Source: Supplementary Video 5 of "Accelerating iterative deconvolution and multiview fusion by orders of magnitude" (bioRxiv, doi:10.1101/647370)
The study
The authors develop software for deconvolution (computational removal of blur) and for registering and fusing several views of one sample, and test it on specimens from single cells to embryos and cleared mouse tissue.

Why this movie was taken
It is a live test sample for dual-view light-sheet microscopy (diSPIM). A C. elegans embryo (strain DCR6371) lies on a coated coverslip in M9 buffer. Green: membrane-targeted GFP under an fmi-1 promoter fragment, marking a subgroup of neurons. Magenta: mCherry-histone in all nuclei. All panels are maximum intensity projections of the same embryo: left, raw data from one view (View A); middle, traditional deconvolution (Trad); right, deconvolution with a Wiener-Butterworth back projector (WB). Top row: lateral view (XY); bottom row: axial view (ZY). 50 time points, about 1.5 min apart (the Methods say 100 s); printed clock 376 to 449 min, its zero point not stated in the text available. Scale bar 10 µm.

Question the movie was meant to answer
What do the labelled neurons and nuclei do over this period, and how do they appear in the raw and the two processed versions, in each viewing direction?

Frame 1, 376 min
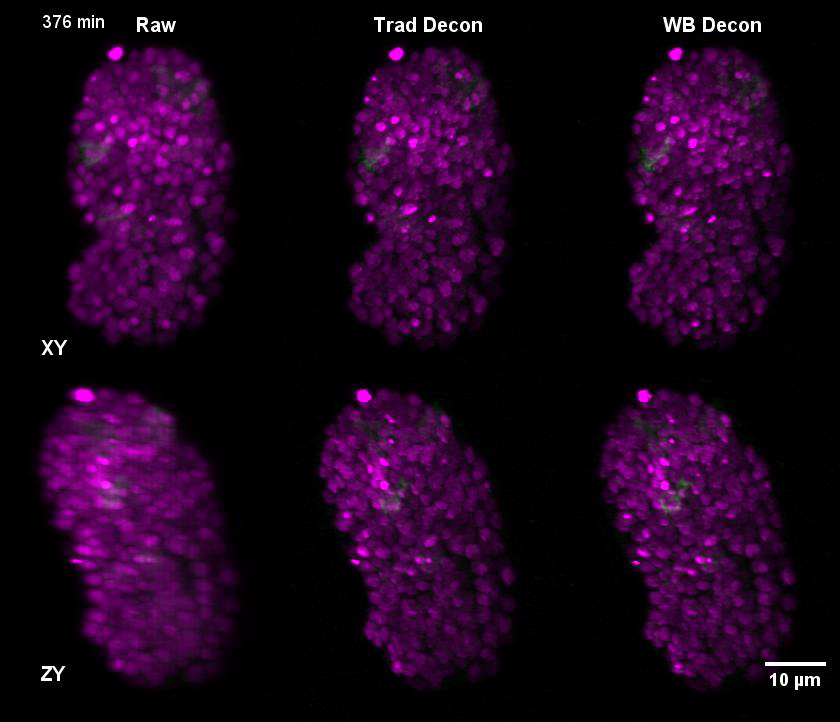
This is a C. elegans embryo in mid-morphogenesis, when most of its roughly 550 cells have been born and it begins reshaping into a worm. In this species, epidermal cells enclose the body, then actomyosin contraction in the lateral epidermis, guided by circumferential actin bundles, squeezes the embryo longer and thinner inside its eggshell. Meanwhile neurons extend processes into the nerve ring and ventral cord. mCherry-histone tracks every nucleus, while membrane GFP from the fmi-1 promoter fragment can show a neuronal subset's cell bodies and neurites, so the movie can relate neuronal outgrowth to body folding.

The embryo now appears to be near the bean-to-comma transition: a notch, probably ventral, separates a broad end packed with small nuclei, probably the head, from a shorter tail end. Larger, spaced nuclei along the opposite edge are probably epidermal. A few compact, bright nuclei could be dividing or dying; the brightest body, at the head pole, may be a polar body. GFP is faint, limited to two patches in the head and a trace near the notch, so expression is probably just starting, with no clear neurite. In the raw axial view, nuclei smear together along depth; both deconvolutions separate them, so that stretching is optical, not cell shape.

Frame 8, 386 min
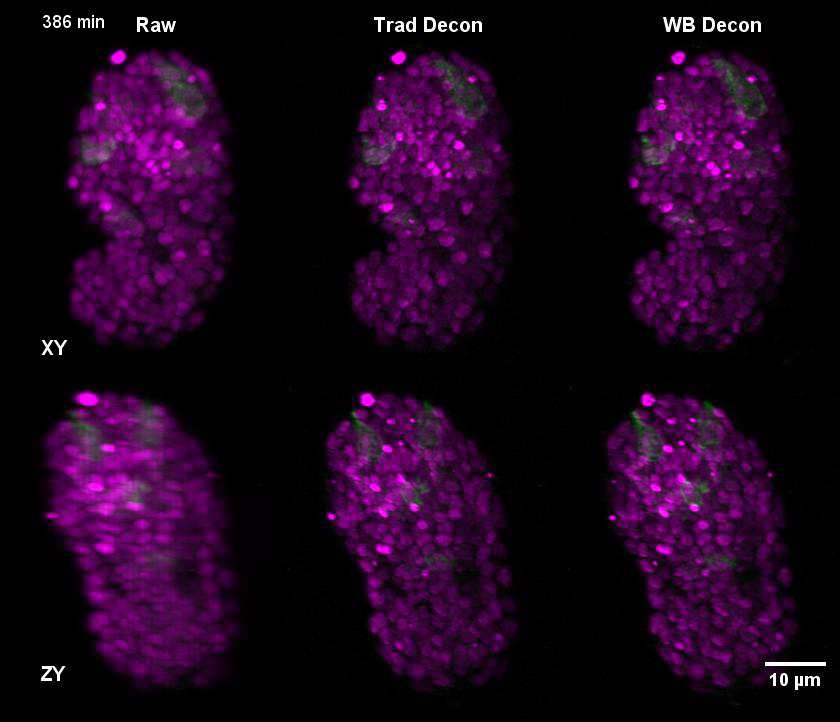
A small set of head neurons is building up membrane GFP, so the fmi-1 promoter fragment is probably becoming more active there, though GFP maturation also contributes. The signal rises gradually at the side of the head opposite the notch, and the axial view resolves what looked like one patch into two groups, one on each side of the midline, probably a left-right pair. Each now tapers toward the head pole, which could be the start of dendrites: in amphid sensory neurons, tips attach near the future nose and are drawn out as the tissues move. No long neurite is evident yet. The group nearer the ventral side and the trace beside the notch are also clearer.

The notch deepens modestly, consistent with the comma stage, while overall length barely changes. Compact bright nuclei in the head come and go, fitting continued divisions or deaths, but histone signal alone cannot separate these.

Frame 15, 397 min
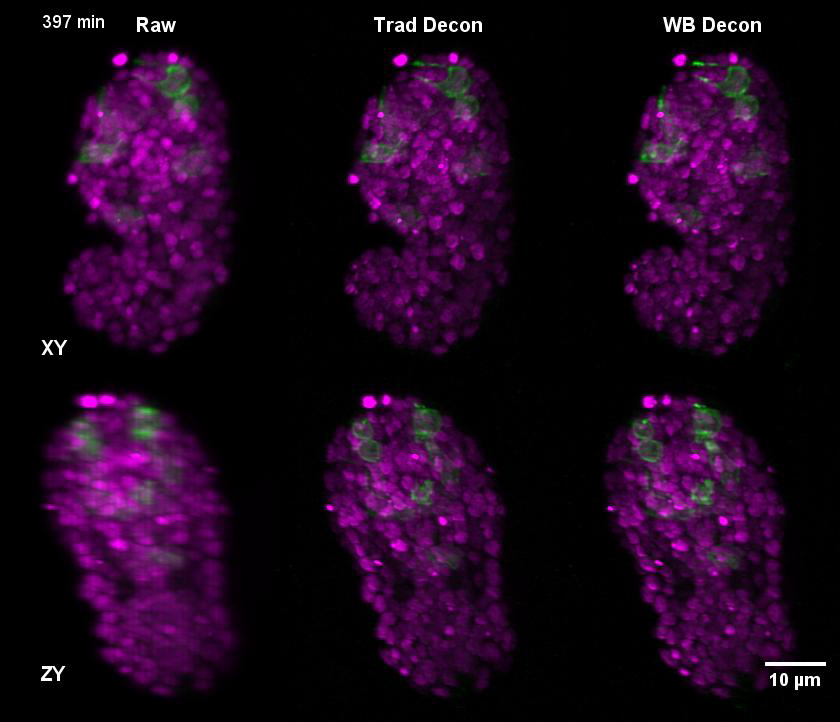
A GFP-positive head cell divides, so the fmi-1 promoter fragment is already active in a neuronal precursor. In the deconvolved axial view, the tapered cell on one side of the midline rounds into a single sphere by about 394 min, as mitotic cells do when cortical tension rises, then becomes two touching, membrane-ringed bodies by 397 min. Its presumed partner on the other side is now rounded too, probably a few minutes behind. The taper I read as a possible early dendrite therefore belonged to a cell that had not finished dividing.

Thin GFP-positive processes now run from the dorsal head group toward the nose, and one extends forward from the ventral group. They may be neurites or strands left attached when the cells rounded. A second compact histone-bright body appears at the head pole, perhaps an extruded dying cell. The notch deepens slightly as the tail curls ventrally.

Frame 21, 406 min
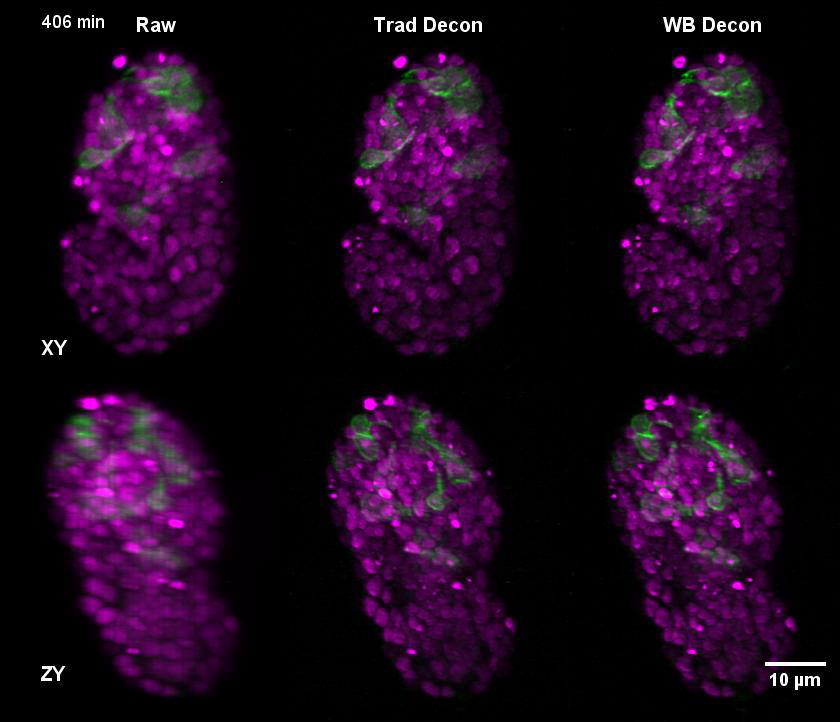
The first labelled head cells to divide are now taking on neuronal shapes. The two daughters formed by 397 min lose their roundness and flatten against each other, with membrane GFP concentrated at their contact from about 400 min. This fits cortical relaxation and adhesion after cytokinesis. The rounded partner across the midline also gives way to elongated bodies, so it probably divided too, although the axial view does not resolve two clean daughters.

Strands toward the nose persist and become more continuous, which favours neurites over mere leftover attachments. The ventral group gives the clearest case: a teardrop-shaped cell now has a process several micrometres long running into the head, perhaps an early axon heading for the nerve ring. Tissue stretching may lengthen these processes alongside growth at their tips.

The tail folds against the ventral side, narrowing the notch to an oblique slit, as epidermal elongation predicts. A compact histone-bright body persists near the tail tip for several minutes, more consistent with a dying cell than mitosis.

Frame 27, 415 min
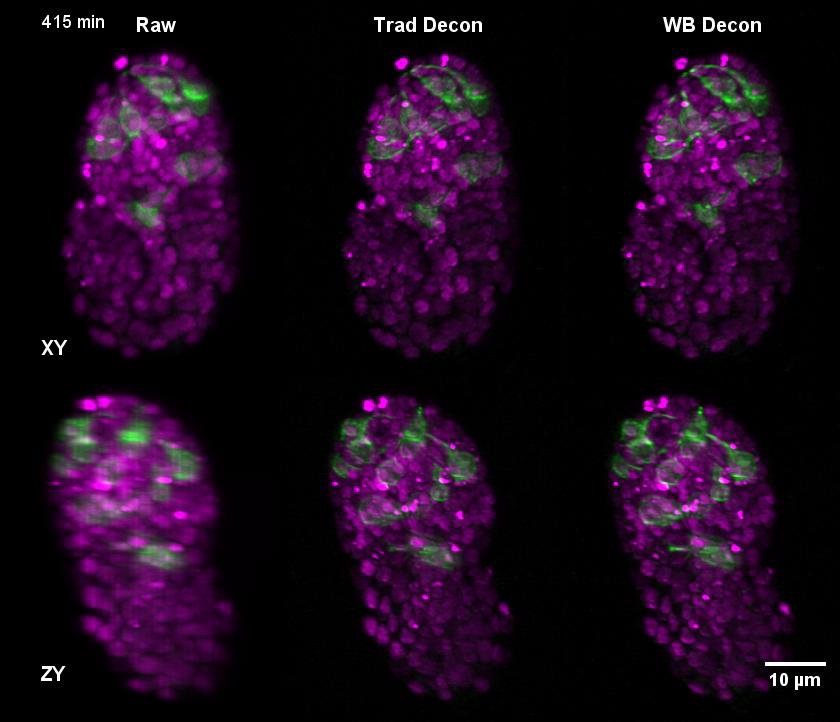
Some labelled head neurons separate into rounded bodies and thin processes while another labelled cell prepares to divide. In the deconvolved axial view, a triangular cell near the midline, tapered toward the nose until about 412 min, rounds into a membrane-ringed sphere about 4.5 µm wide by 413-415 min. This matches the sphere that preceded the division at 394 min, so it is probably entering mitosis. To one side, a broad GFP-positive strand becomes a round body joined by a fine, straight process to a junction near the nose. That could be a dendrite drawn out behind an anchored tip, as known for amphid neurons, or this cell too may be rounding to divide.

The GFP-positive cell beside the former notch brightens and sends a process transversely from about 409 min, perhaps an axon heading toward or across the midline.

The ventral teardrop cell keeps its process: the stalk shortens in the axial view, but the oblique strand into the head remains in the lateral view. Condensed histone lies against the stalk rather than in the soma, so it need not mean this cell is dying.

The slit closes by about 415 min as the tail presses against the ventral side, probably approaching 1.5-fold. The outline barely lengthens, so elongation is probably taken up by folding within the eggshell.

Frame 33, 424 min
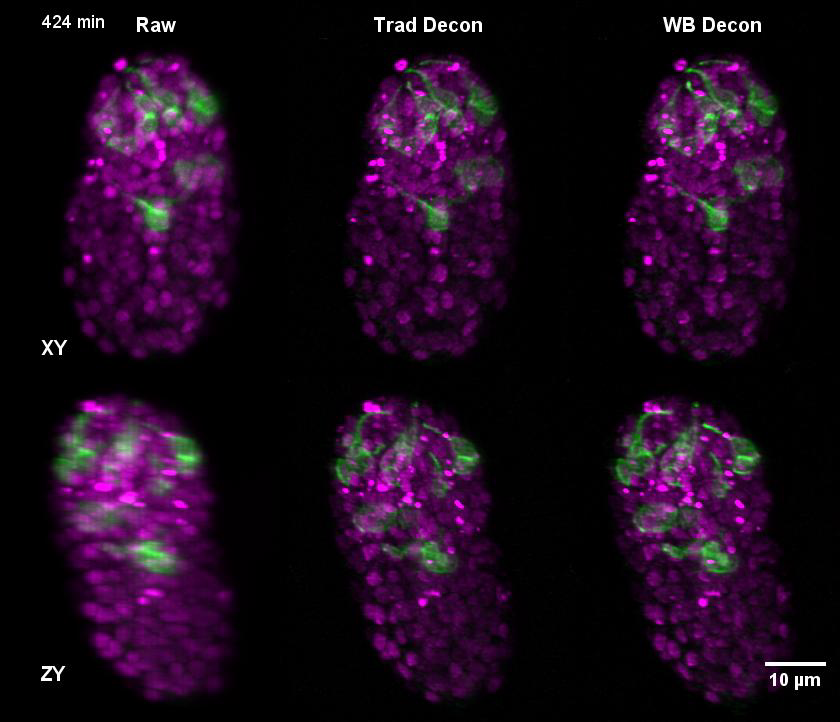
Labelled head cells are still dividing while keeping their links to the nose, so neurite formation and the last divisions overlap. The midline cell that had rounded by 415 min becomes two smaller stacked outlines by 416 min. The round body at the end of the straight nose process becomes two touching, membrane-ringed bodies at 419-421 min, and by 424 min GFP is concentrated at their contact, as in the first labelled pair. Its process to the nose stays visible throughout. Histone does not resolve the mitotic figures, so these divisions are read from membrane shape.

The neuron beside the former notch is polarising: its soma brightens and rounds while one process, roughly 8 µm long by 424 min, extends ventrally and tapers to a fine thread. The sideways process ends in a thickened tip that could be a growth cone, which strengthens the axon reading, although its target is unproven.

The superficial dorsal soma starts to recede from the nose after about 421 min, joined to it by a lengthening strand, as when a dendrite is drawn out from a fixed tip. The small ventral cell remains a round soma with a fine strand arching forward, which makes death unlikely.

Condensed histone bodies persist behind the head neurons and in the tail, several probably dying cells. A nucleus-free gap appears inside the posterior end, perhaps part of the body fold.

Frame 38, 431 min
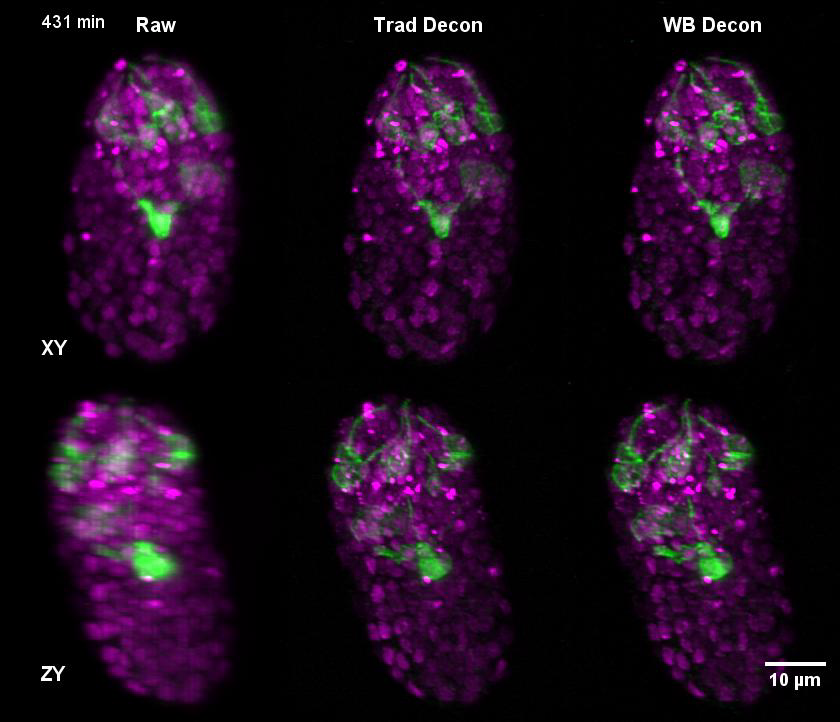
The neuron beside the former notch is extending a process forward into the head, so its outgrowth now includes a clear anterior turn. From about 427 min a fine, beaded continuation bends toward the head, and by 431 min its tip lies roughly 5 µm farther forward than at 424 min, just behind the head neurons, while the soma slips back only about 1 µm. The axial view shows this forward thread as well as the sideways process, so the cell may have two branches, or two labelled cells may overlap. Growth-cone advance along a guidance path is likely, but rising membrane GFP, which strongly brightens the soma, could also be revealing a neurite already there.

A second neurite grows in the head. One head soma has a short spur toward the midline at 424 min; in the axial view it becomes a continuous arched strand reaching the midline cells by 431 min. With its strand to the nose, this cell looks bipolar, as a sensory neuron with a dendrite and an axon would.

Head somata settle farther back while their processes stay attached near the nose. The superficial dorsal soma retreats from about 6 to 7.5 µm behind the head pole, trailing a long strand, and three strands fan from the nose in the axial view, further supporting dendrites drawn out from anchored tips.

The posterior nucleus-free gap closes, so it does not by itself show a steadily deepening fold.

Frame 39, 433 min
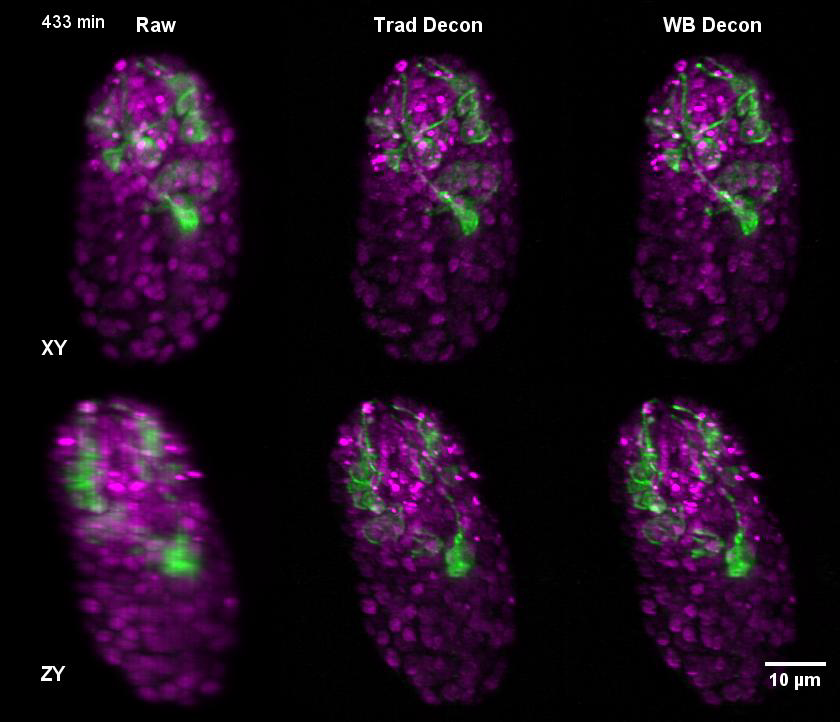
The embryo has abruptly moved inside its eggshell, probably because body-wall muscles have begun to twitch; in this species the first contractions come at about the 1.5-fold stage. Between consecutive time points, the bright neuron beside the former notch shifts several micrometres and, in the axial view, goes from deep to near the surface. Head somata and nuclei throughout the body rearrange too, far faster than cells migrate or axons grow. The groups do not all shift alike, which suggests a roll combined with twisting or bending, although two time points cannot show the contraction itself.

Most apparent neurite changes are therefore a new viewing angle. That angle shows the bright neuron's forward process as a thin, beaded thread reaching the head cluster, supporting a genuine axon-like process. The sideways outline now looks separate from its soma in the axial view, so two overlapping cells seem likelier than the branched neuron I suggested. Strands still reach the nose, so those attachments seem to withstand the movement.

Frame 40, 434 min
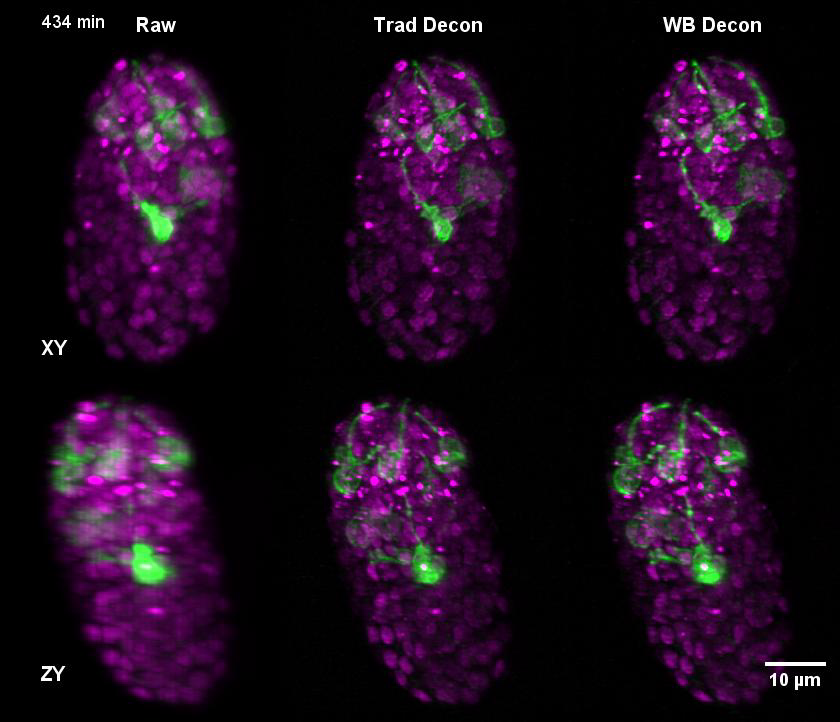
The embryo rolls back toward its earlier position, so the movement at 433 min was at least partly reversible, as expected for early muscle twitching rather than steady morphogenesis. Within one interval, the bright neuron shifts about 4 µm sideways and sinks from near the surface toward mid-depth. A weakly labelled cell group at a different depth shifts slightly the other way in the lateral view, which suggests rotation about the long axis. In the head, the superficial dorsal neuron again trails its strand along the edge, and three strands again fan from the nose in the axial view, much as at 431 min. Those nose attachments have apparently survived rolling both ways.

The bright neuron's beaded forward process bends with the movement but stays continuous with the soma, behaving like a real, flexible neurite. The sideways strand again meets the soma in both views, so my preference for two overlapping cells at 433 min was premature; a branch or a touching neighbour both remain possible.

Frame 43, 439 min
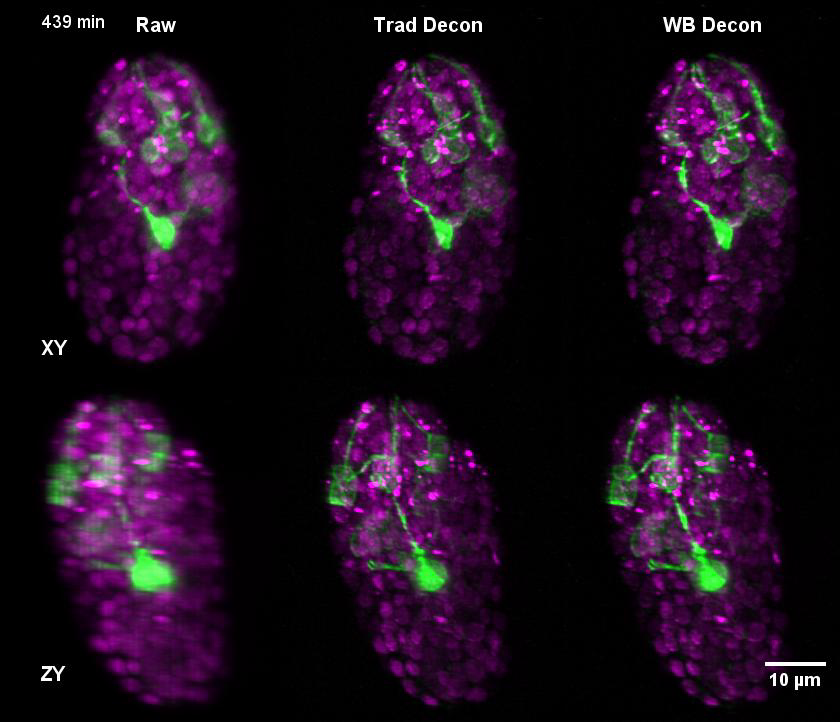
The embryo keeps twitching while its neurons hold their connections, so muscle activity now seems to be repeated rather than a single event. The head neurons shift at 436 min, return close to their earlier arrangement at 437 min, then shift again by 439 min, when the superficial dorsal soma again lies flatter and farther back along the head's edge. Their boxy axial outlines at 439 min probably reflect movement during the scan.

The head neuron that sent a process to the midline before twitching began keeps it through these movements. In the axial view the strand is already continuous at 434 min and bows into a higher arch by 439 min, which may be a changed angle or slack rather than growth. With its strand to the nose, this still fits a dendrite plus an axon heading for the forming nerve ring, though overlap with a neighbour remains possible.

The bright neuron's soma tapers smoothly into its forward process, whose far part thickens and brightens from 437 min, perhaps as membrane or GFP accumulates. The sideways strand also persists, ending in a flared tip that could be a growth cone.

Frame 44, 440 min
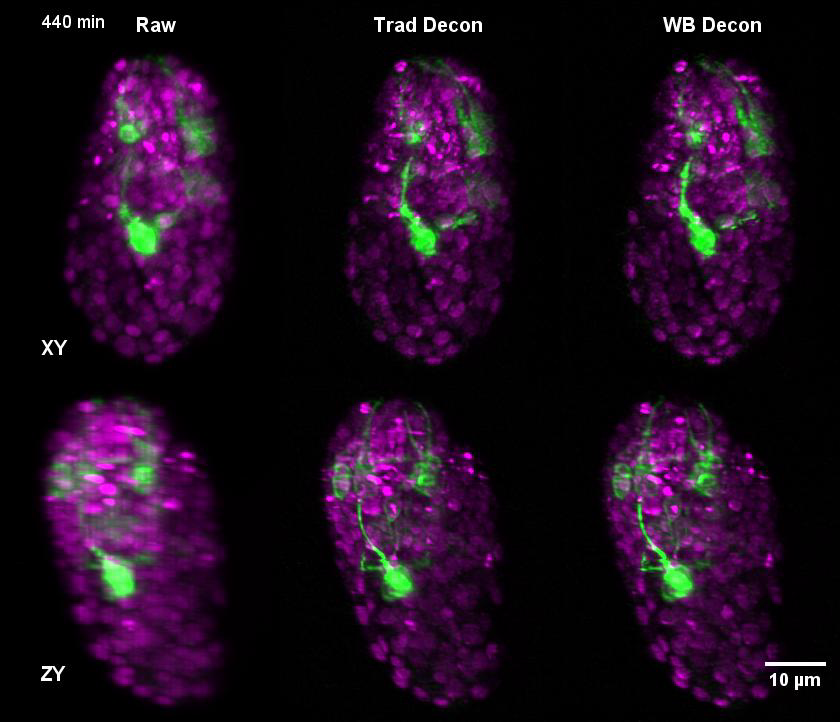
The embryo twitches again, and its largely fixed outline suggests that the body is turning inside the eggshell. In one interval the bright neuron's soma moves about 3 µm in the lateral view and 5 µm in depth, too fast for migration. Its sideways strand shortens in the axial view but lengthens in the lateral view, as expected if rotation about the long axis swings a fixed-length strand; this is not retraction or growth. It stays beside the soma, so it moves with that cell, though a branch and an attached neighbour both remain possible.

The forward process bows in the axial view yet stays joined to the soma, showing how slack and flexible it is. Strands still reach the nose, but the arched process I used to call one head neuron bipolar is no longer distinct, so that reading needs confirmation. The streaked dorsal somata probably moved during the scan. A faint labelled cell with a thin, rear-facing thread also becomes visible near the midline, probably exposed by the turn.

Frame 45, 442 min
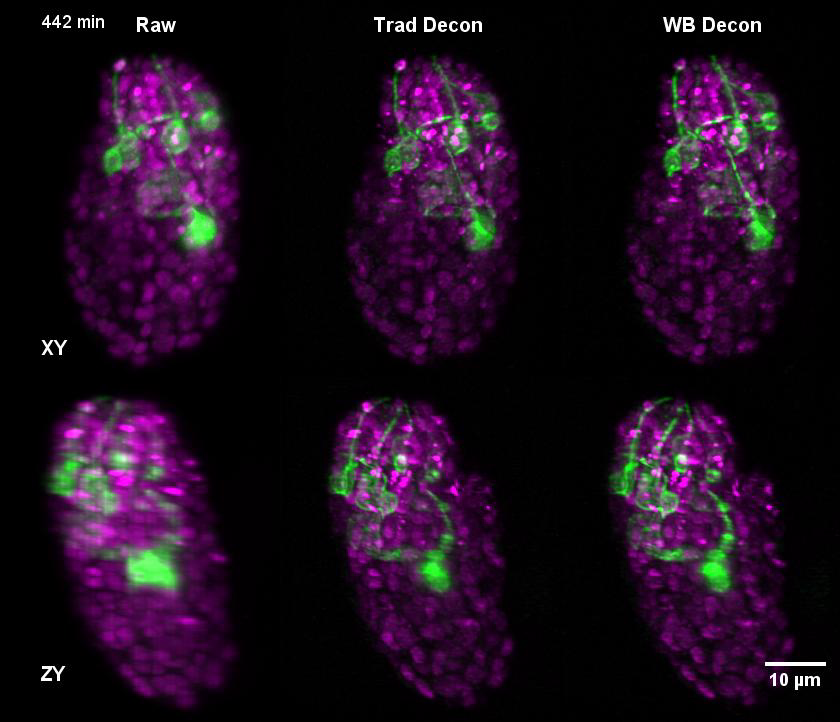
The embryo makes its largest turn so far, so muscle contraction is now probably strong enough to roll the body well around its long axis. In one interval the bright neuron shifts about 9 µm sideways in the lateral view and 6 µm in depth. The dorsal head somata appear to swing the other way while the outline hardly changes, as in rotation within the eggshell.

The turn spreads the left and right head neurons apart in the lateral view, each group with a strand to the nose. A thin process now bridges them just ahead of their somata. This supports the arched process at 439 min as a midline-directed axon, probably in the forming nerve ring, though projection could join separate strands.

The bright neuron's forward process, bowed at 440 min, looks straight laterally but curved axially, so its apparent shape depends on viewing angle. The sideways strand follows the rear border of the faintly labelled cells, so part of it may be their membrane rather than a branch.

